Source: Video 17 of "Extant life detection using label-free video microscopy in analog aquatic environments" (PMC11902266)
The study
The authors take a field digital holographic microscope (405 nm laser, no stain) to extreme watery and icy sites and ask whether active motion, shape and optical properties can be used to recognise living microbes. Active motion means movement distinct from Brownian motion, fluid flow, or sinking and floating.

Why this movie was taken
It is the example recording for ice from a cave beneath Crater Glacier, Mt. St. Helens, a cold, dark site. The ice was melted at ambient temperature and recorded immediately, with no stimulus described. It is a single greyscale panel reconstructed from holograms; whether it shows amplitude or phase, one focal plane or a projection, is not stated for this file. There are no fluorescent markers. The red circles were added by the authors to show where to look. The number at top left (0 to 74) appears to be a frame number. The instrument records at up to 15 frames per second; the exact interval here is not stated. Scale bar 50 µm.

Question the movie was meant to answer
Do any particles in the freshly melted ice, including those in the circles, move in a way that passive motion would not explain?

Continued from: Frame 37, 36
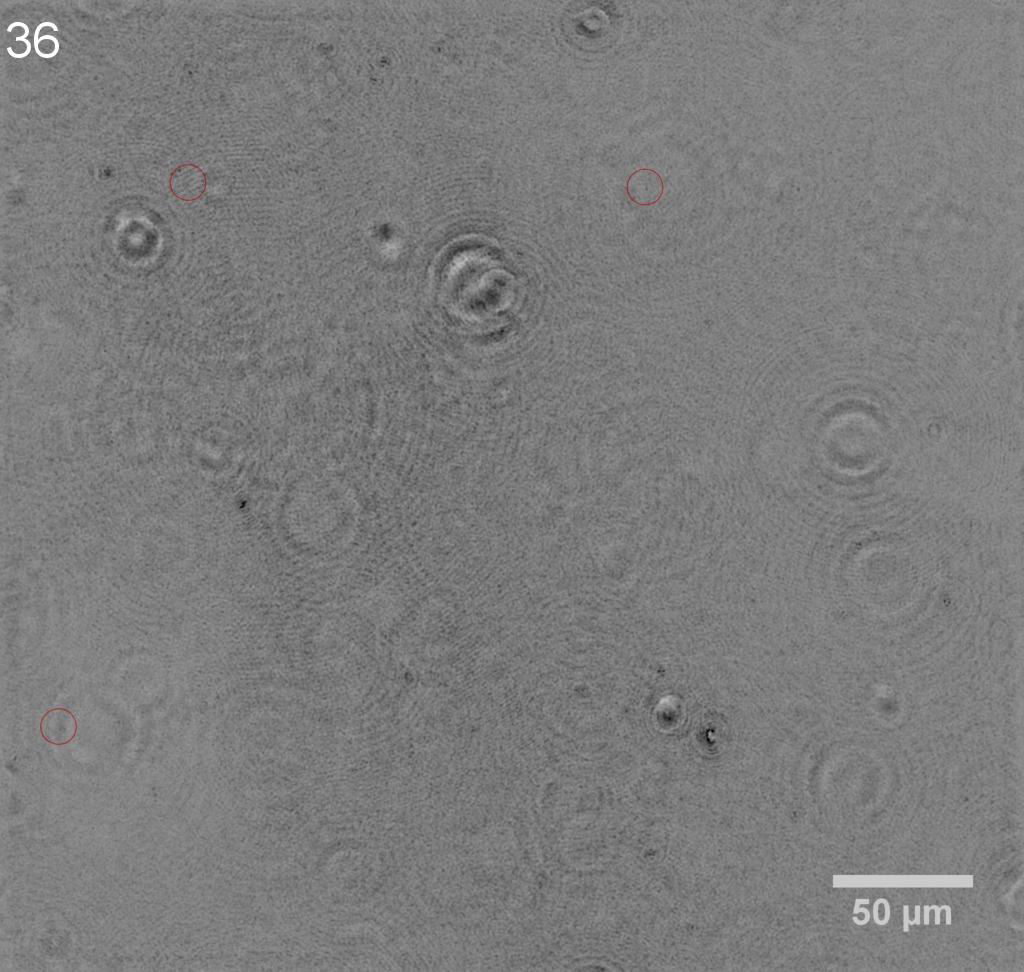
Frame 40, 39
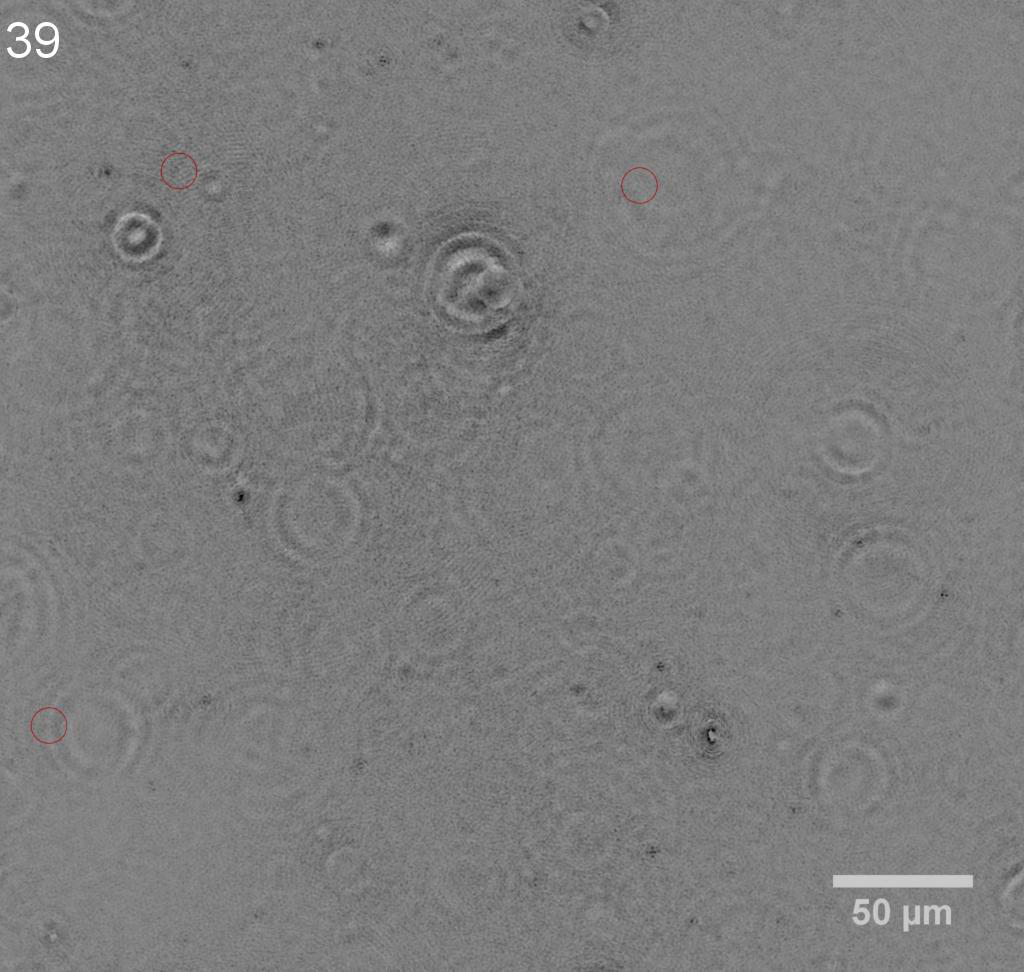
The three tracked targets keep running without a turn or pause, as cells with steadily working motors would. Over three frames the one left of the large ringed body covers about 5 µm, the lower-left one about 3.3 µm and the third about 2 µm, close to their earlier paces. The smudge inside the lower-left circle does not travel with the target: the circle moves on and leaves it trailing along the rim of the neighbouring ring. No cell body is therefore visible for this track, and its case rests on the path alone.

The fluid matters for this reading. Several free specks shift 2–3 µm on a shared course, while others hardly move. That drift could supply part of the first target's travel, but runs nearly crosswise to the other two, so it cannot carry them. For the third, whose travel is no larger than the drift, direction is the better evidence.

Their headings now span only about 45°, so the fanning out I noted has not continued, and a separate current at their depth remains possible.

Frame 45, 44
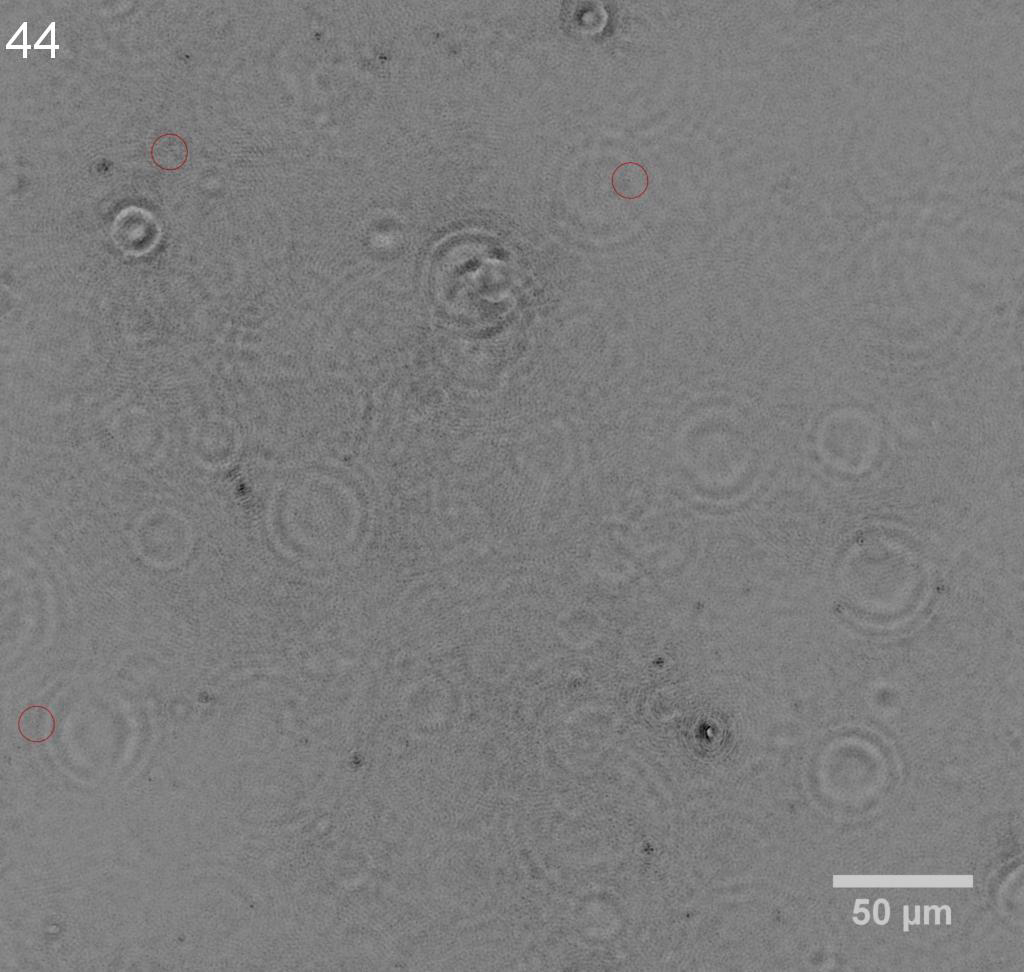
The three tracked targets keep running for four frames, as cells with steadily working motors would, then the fastest one abruptly loses its pace. The one near the small ringed body advances at 1.6–2 µm per frame until clock 43, but only about 0.5 µm in the last step, when its sideways travel stops. That brings its total to nearly 8 µm. A fall in thrust, contact with a wall or a turn into depth would each do this; one step cannot separate them. The third covers nearly 4 µm at its earlier pace. The lower-left target covers about 4.5 µm, slowing from about 1.1 to 0.9 µm per frame.

Many free specks shift 1.5–3 µm together, broadly along the first target's course, so the water probably supplies up to a third of its travel. The lower-left target moves nearly crosswise to that drift. The third would still keep about 2.5 µm of independent travel, so its case remains the weakest.

Their headings now spread about 50°, close to the last interval, so I should not read a trend in widening or narrowing. No cell body is clear in any circle, and flow at another depth is not excluded.

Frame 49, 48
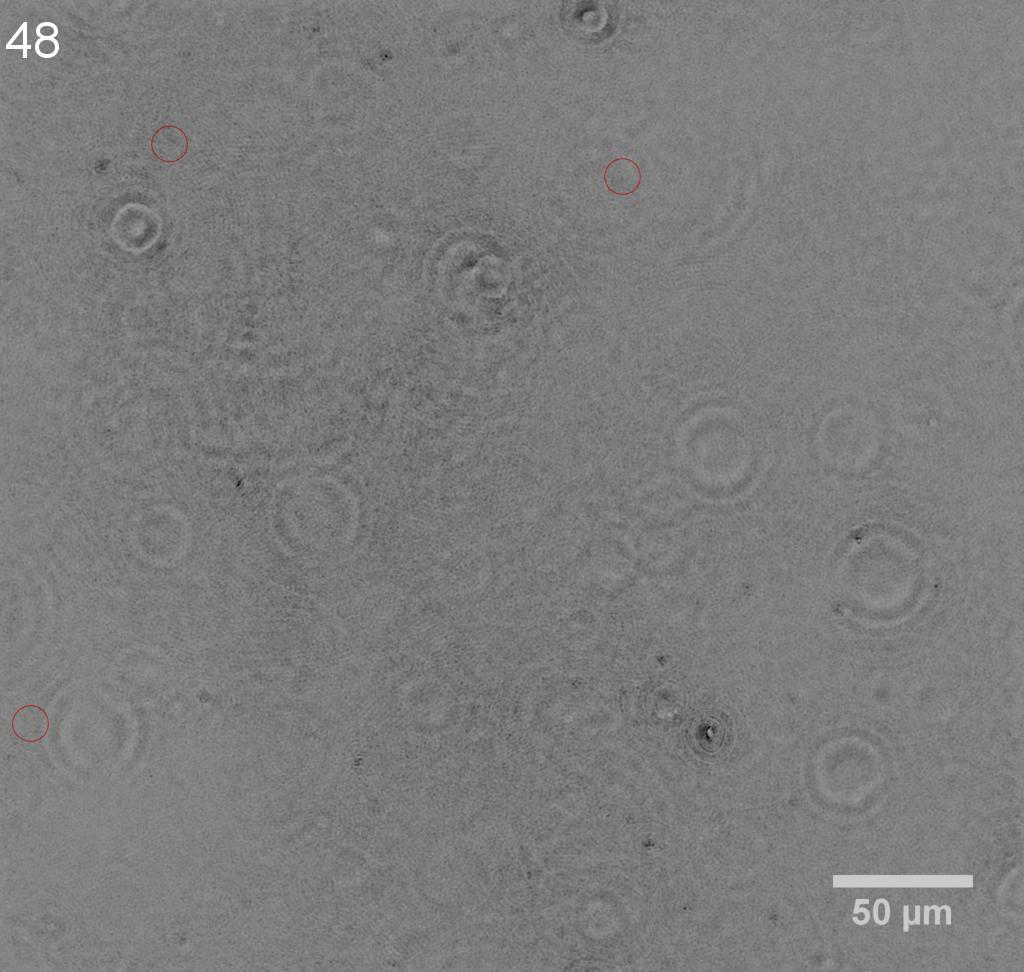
Two of the three tracked targets now move much more weakly, as swimming cells might if thrust fell, a wall added drag or their course tilted in depth. The one beside the small ringed body at upper left covers about 3 µm in four frames, at roughly 0.7 µm per frame. Its sideways travel has stopped completely, so its course has swung onto the direction of the drift. The lower-left one covers only about 2.3 µm, down from 0.9 to 0.6 µm per frame. The third keeps its pace, covering about 3 µm, so a shorter recording interval would not explain the slowing. In other work, bacteria slowed beside a wall, mainly through added friction (PMC12423643), but depth is not reported here.

The water now accounts for much of the first target's travel: the ringed body beside it moves 1–1.5 µm the same way, and a free dark speck elsewhere at least 2 µm. For these four frames the first target could be almost passive. The third, whose case I called weakest, now departs most clearly from its surroundings. Headings spread about 90°, which argues against one uniform stream, but uneven flow could contribute to the slowing too.

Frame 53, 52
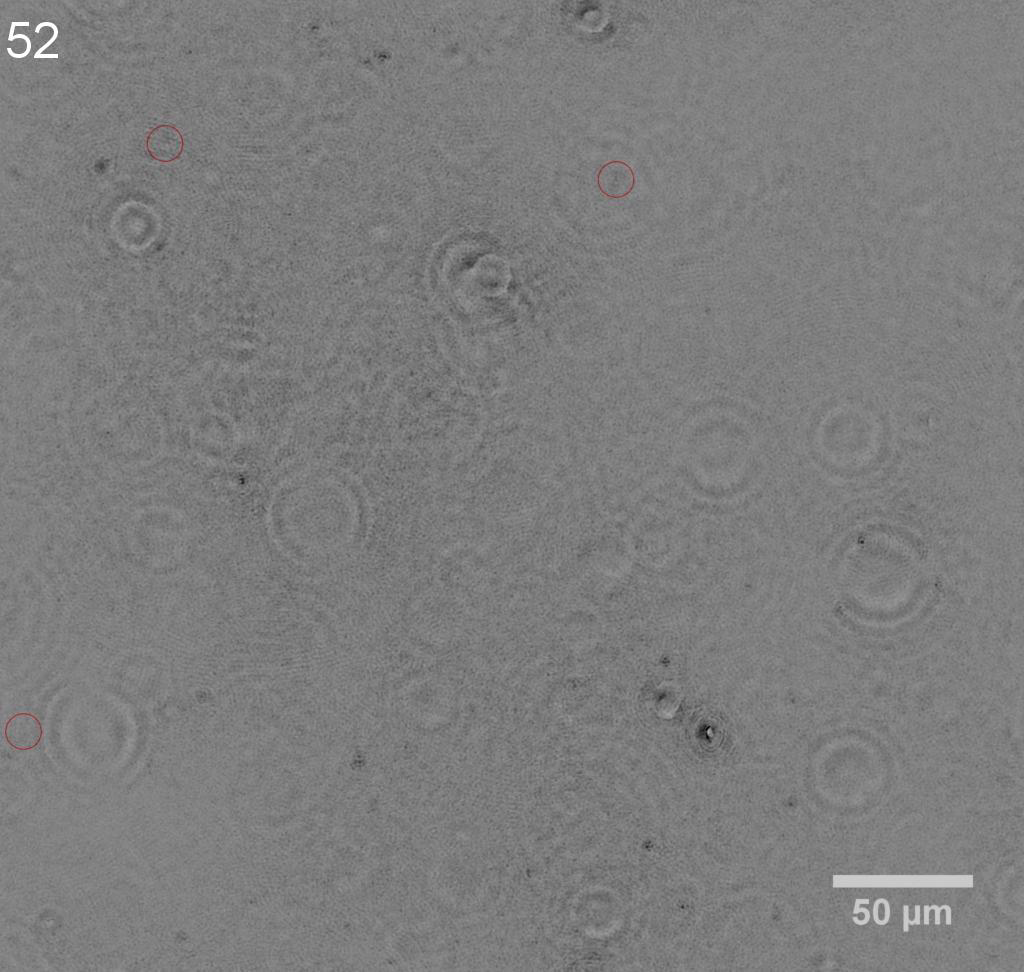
All three tracked targets bend the same way within a few frames, which looks less like separate steering than a shared cause. Between clocks 48 and 51 each loses its lean along the earlier drift and takes up the opposite one: the third swings by roughly 70°, the lower-left by about 55° and the target near the small ringed body by more than 120°. Water at their depth that stopped or reversed would do this simply. Near focus the drift that carried the specks has indeed died away, although it has not reversed.

The first target has not stalled. It still makes small steps near 0.7 µm, but they double back, so its net travel is only about 1.5 µm. Brownian motion plus weak flow could almost explain that.

The lower-left target covers nearly 4 µm against about 2 µm before, mainly through one step of roughly 2 µm that also bends its path. A brief reorientation would fit, although on so faint a target one step could be a tracking correction. The third keeps going at about 0.65 µm per frame. All three keep their common sideways travel, which visible specks do not share, and no cell shape is resolved.

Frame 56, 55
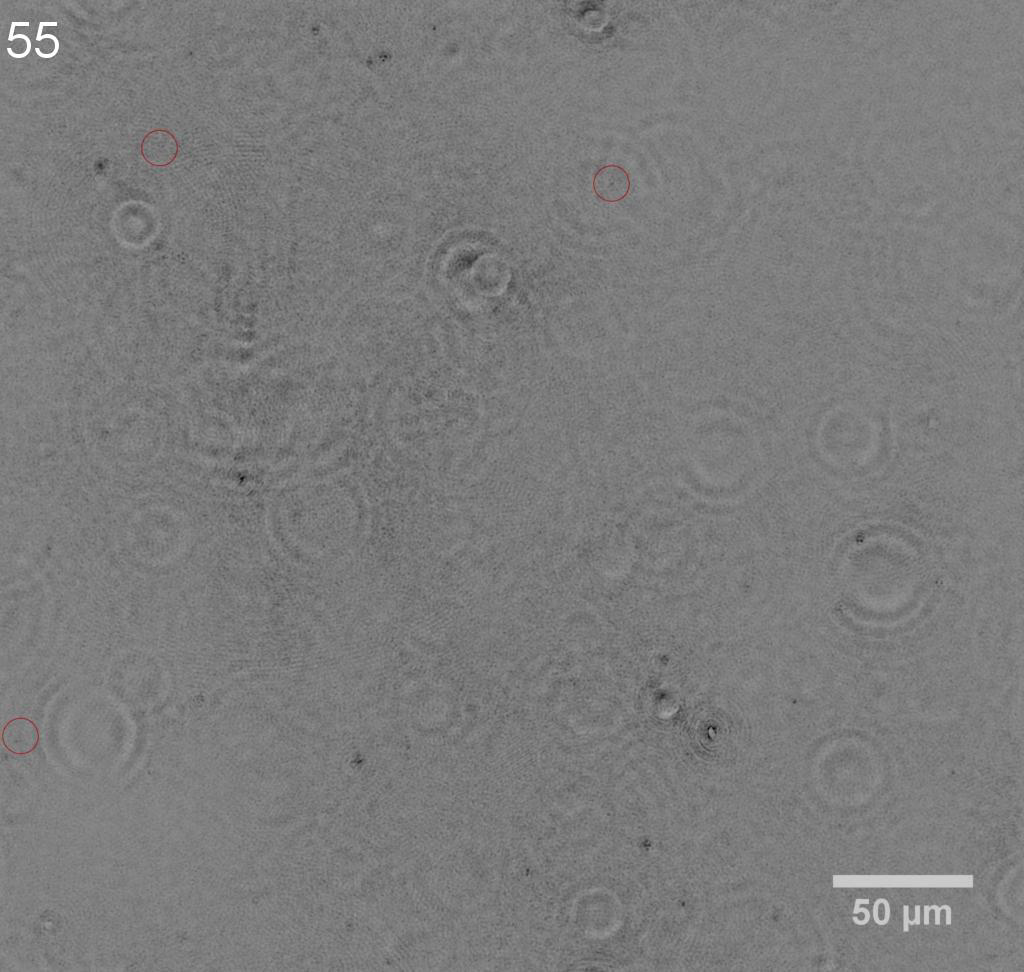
The three tracked targets keep travelling, but they now look less like independent swimmers. The one above the small ringed body at upper left covers about 2.5 µm in three frames, only slightly faster than the small steps it was already making. Its larger net travel comes from holding one heading rather than from a clear gain in thrust. The lower-left one falls back to about 0.7 µm per frame without repeating its large step, while the third holds near 0.7 µm.

Their headings, which converged when all three bent together, now agree within roughly 10–15°, and their paces are similar. A common current at their depth would explain this simply; chance or a shared directional response could too. Most visible specks and rings shift under 1 µm, and a few in-focus bodies move about 1.5 µm in other directions, so the whole sample is not drifting with them. The earlier turn and divergent courses remain better evidence of swimming than this interval.

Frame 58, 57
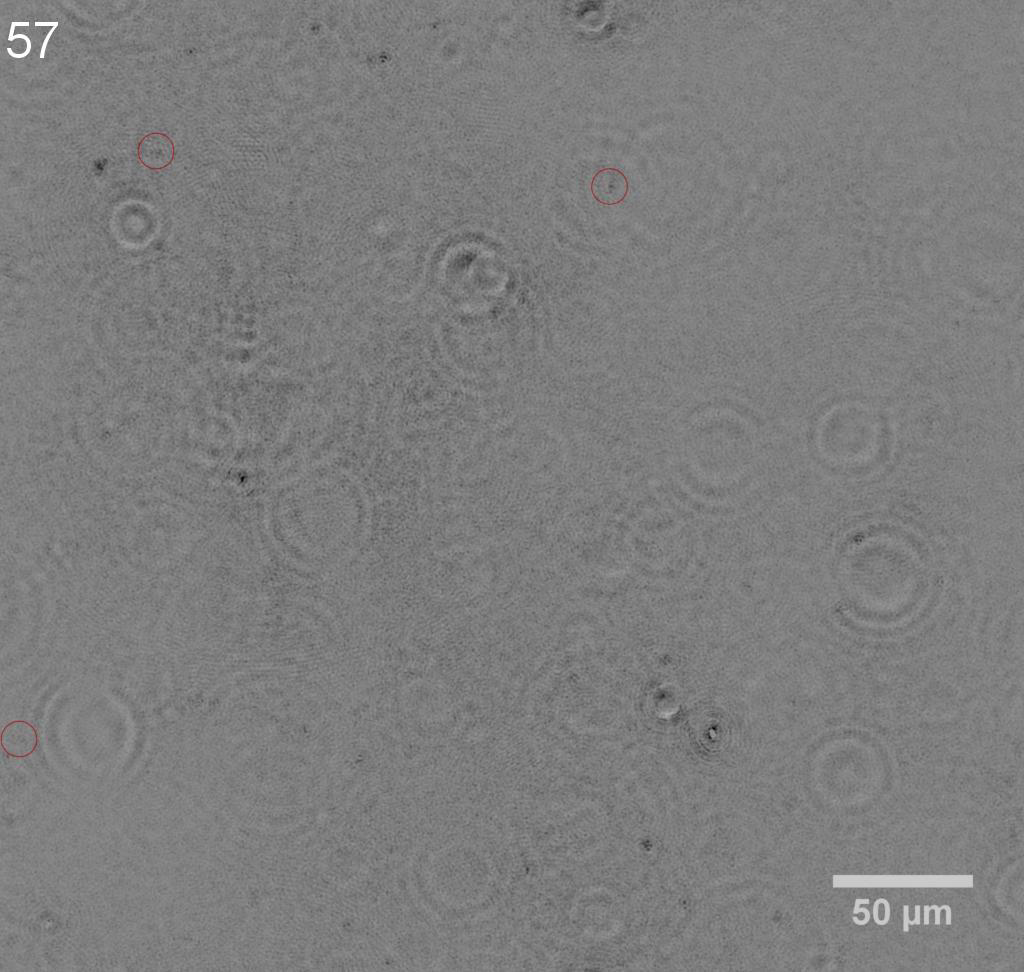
The third target, right of the large ringed body, now carries a compact dark speck roughly 1–2 µm across inside its circle. The speck stays centred while the circle advances, which shows that this track follows a real particle. It is the clearest body yet for any track and about bacterial in size. The target above the small ringed body shows a fainter mark that could still be background. The third's body is perhaps nearer to focus now, but a grain could look the same and no flagella are resolved.

All three keep moving as steadily propelled cells could. The upper-left one covers about 1.8 µm in two frames, the others a little over 1 µm each, without a pause or sharp turn. The water near focus is almost still, with the small ringed body and most dark specks shifting under about 0.6 µm, so drift of the whole sample cannot carry them. Their headings spread over about 40°, still close enough to keep a common current at their depth a serious alternative; the interval strengthens the case for a real body more than for independent swimming.

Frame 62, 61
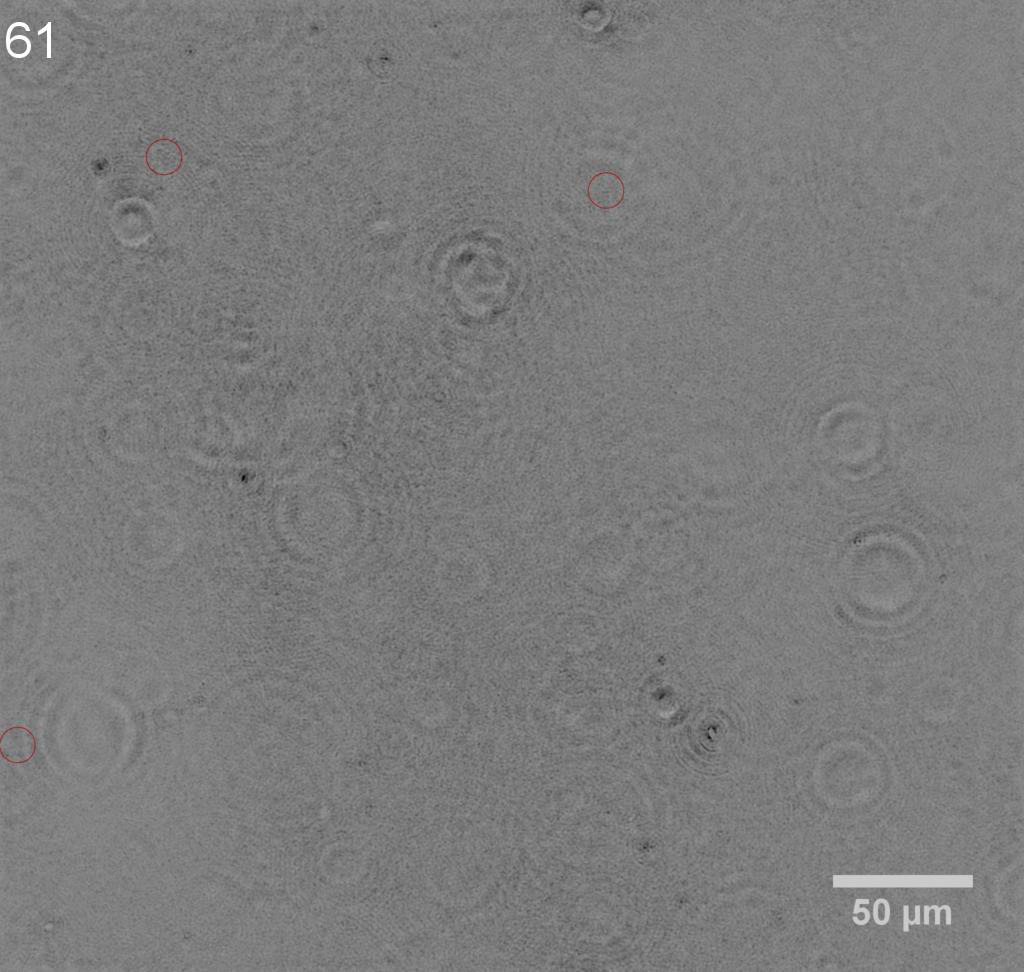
The target above the small ringed body turns sharply, as a swimming cell that reorients would. Right after clock 57 its heading swings by about 100° in one step, and its sideways travel, which has run one way throughout the movie, now runs the other way. It then covers nearly 4 µm in four fairly even steps. The other two do not turn with it: the lower-left one makes about 2 µm and the third about 2 µm along their former courses. Their headings now spread close to 100°, so the common current I called a serious alternative no longer explains all three; it would have to vary across the sample.

Visible water motion gives little help. Most dark specks shift less than 1 µm, and the small ringed body moves about 1 µm roughly opposite to the target beside it.

A motor reversal, deflection at a wall or a local eddy could each turn this particle. In natural seawater, reversals have helped tell bacterial swimming from drift (PMC4728210). The third target slows slightly, to about 0.5 µm per frame, and the compact speck inside its circle fades; travel partly in depth would explain both.

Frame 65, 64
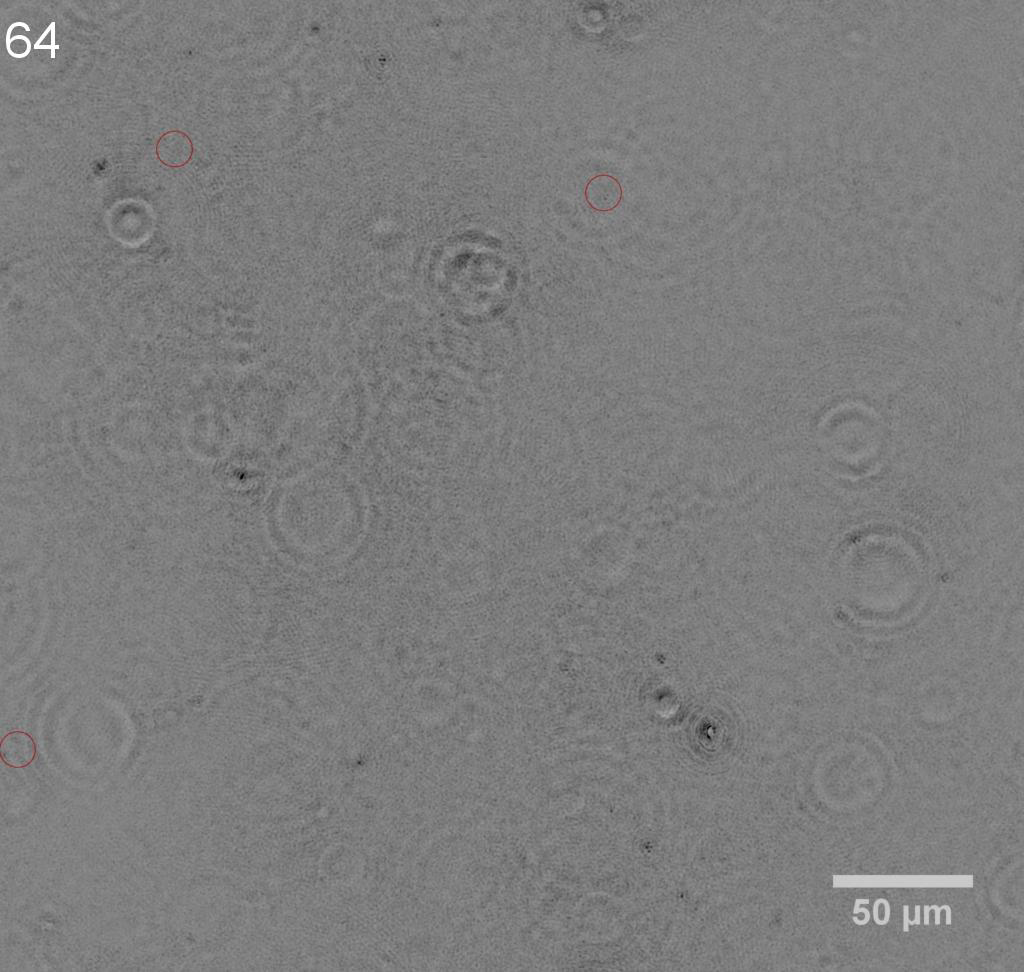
The target above the small ringed body turns again and speeds up, as a cell regaining thrust would. Just after clock 61 it bends by about 60°, then covers about 4.5 µm in three fairly even, straight steps, close to 1.5 µm per frame against 1 before. Its two turns have together sent it back almost opposite to its course before clock 57. That pace approaches its earlier run speed, so its long slowdown was not lasting motor failure. The ringed body below it shifts under 1 µm, partly against its course, and the nearest dark speck stays almost still, so visible drift cannot carry it.

The third target moves only about 1.3 µm along its existing heading, now nearly opposite to the first because the first has reversed. A single current at their depth no longer fits; shear or an eddy still could. The third's travel is only slightly larger than the shifts of nearby particles, so this part is weak evidence.

The lower-left circle advances about 1.5 µm at the field's edge, where any sideways travel may be hidden. No cell shape or flagella are resolved.

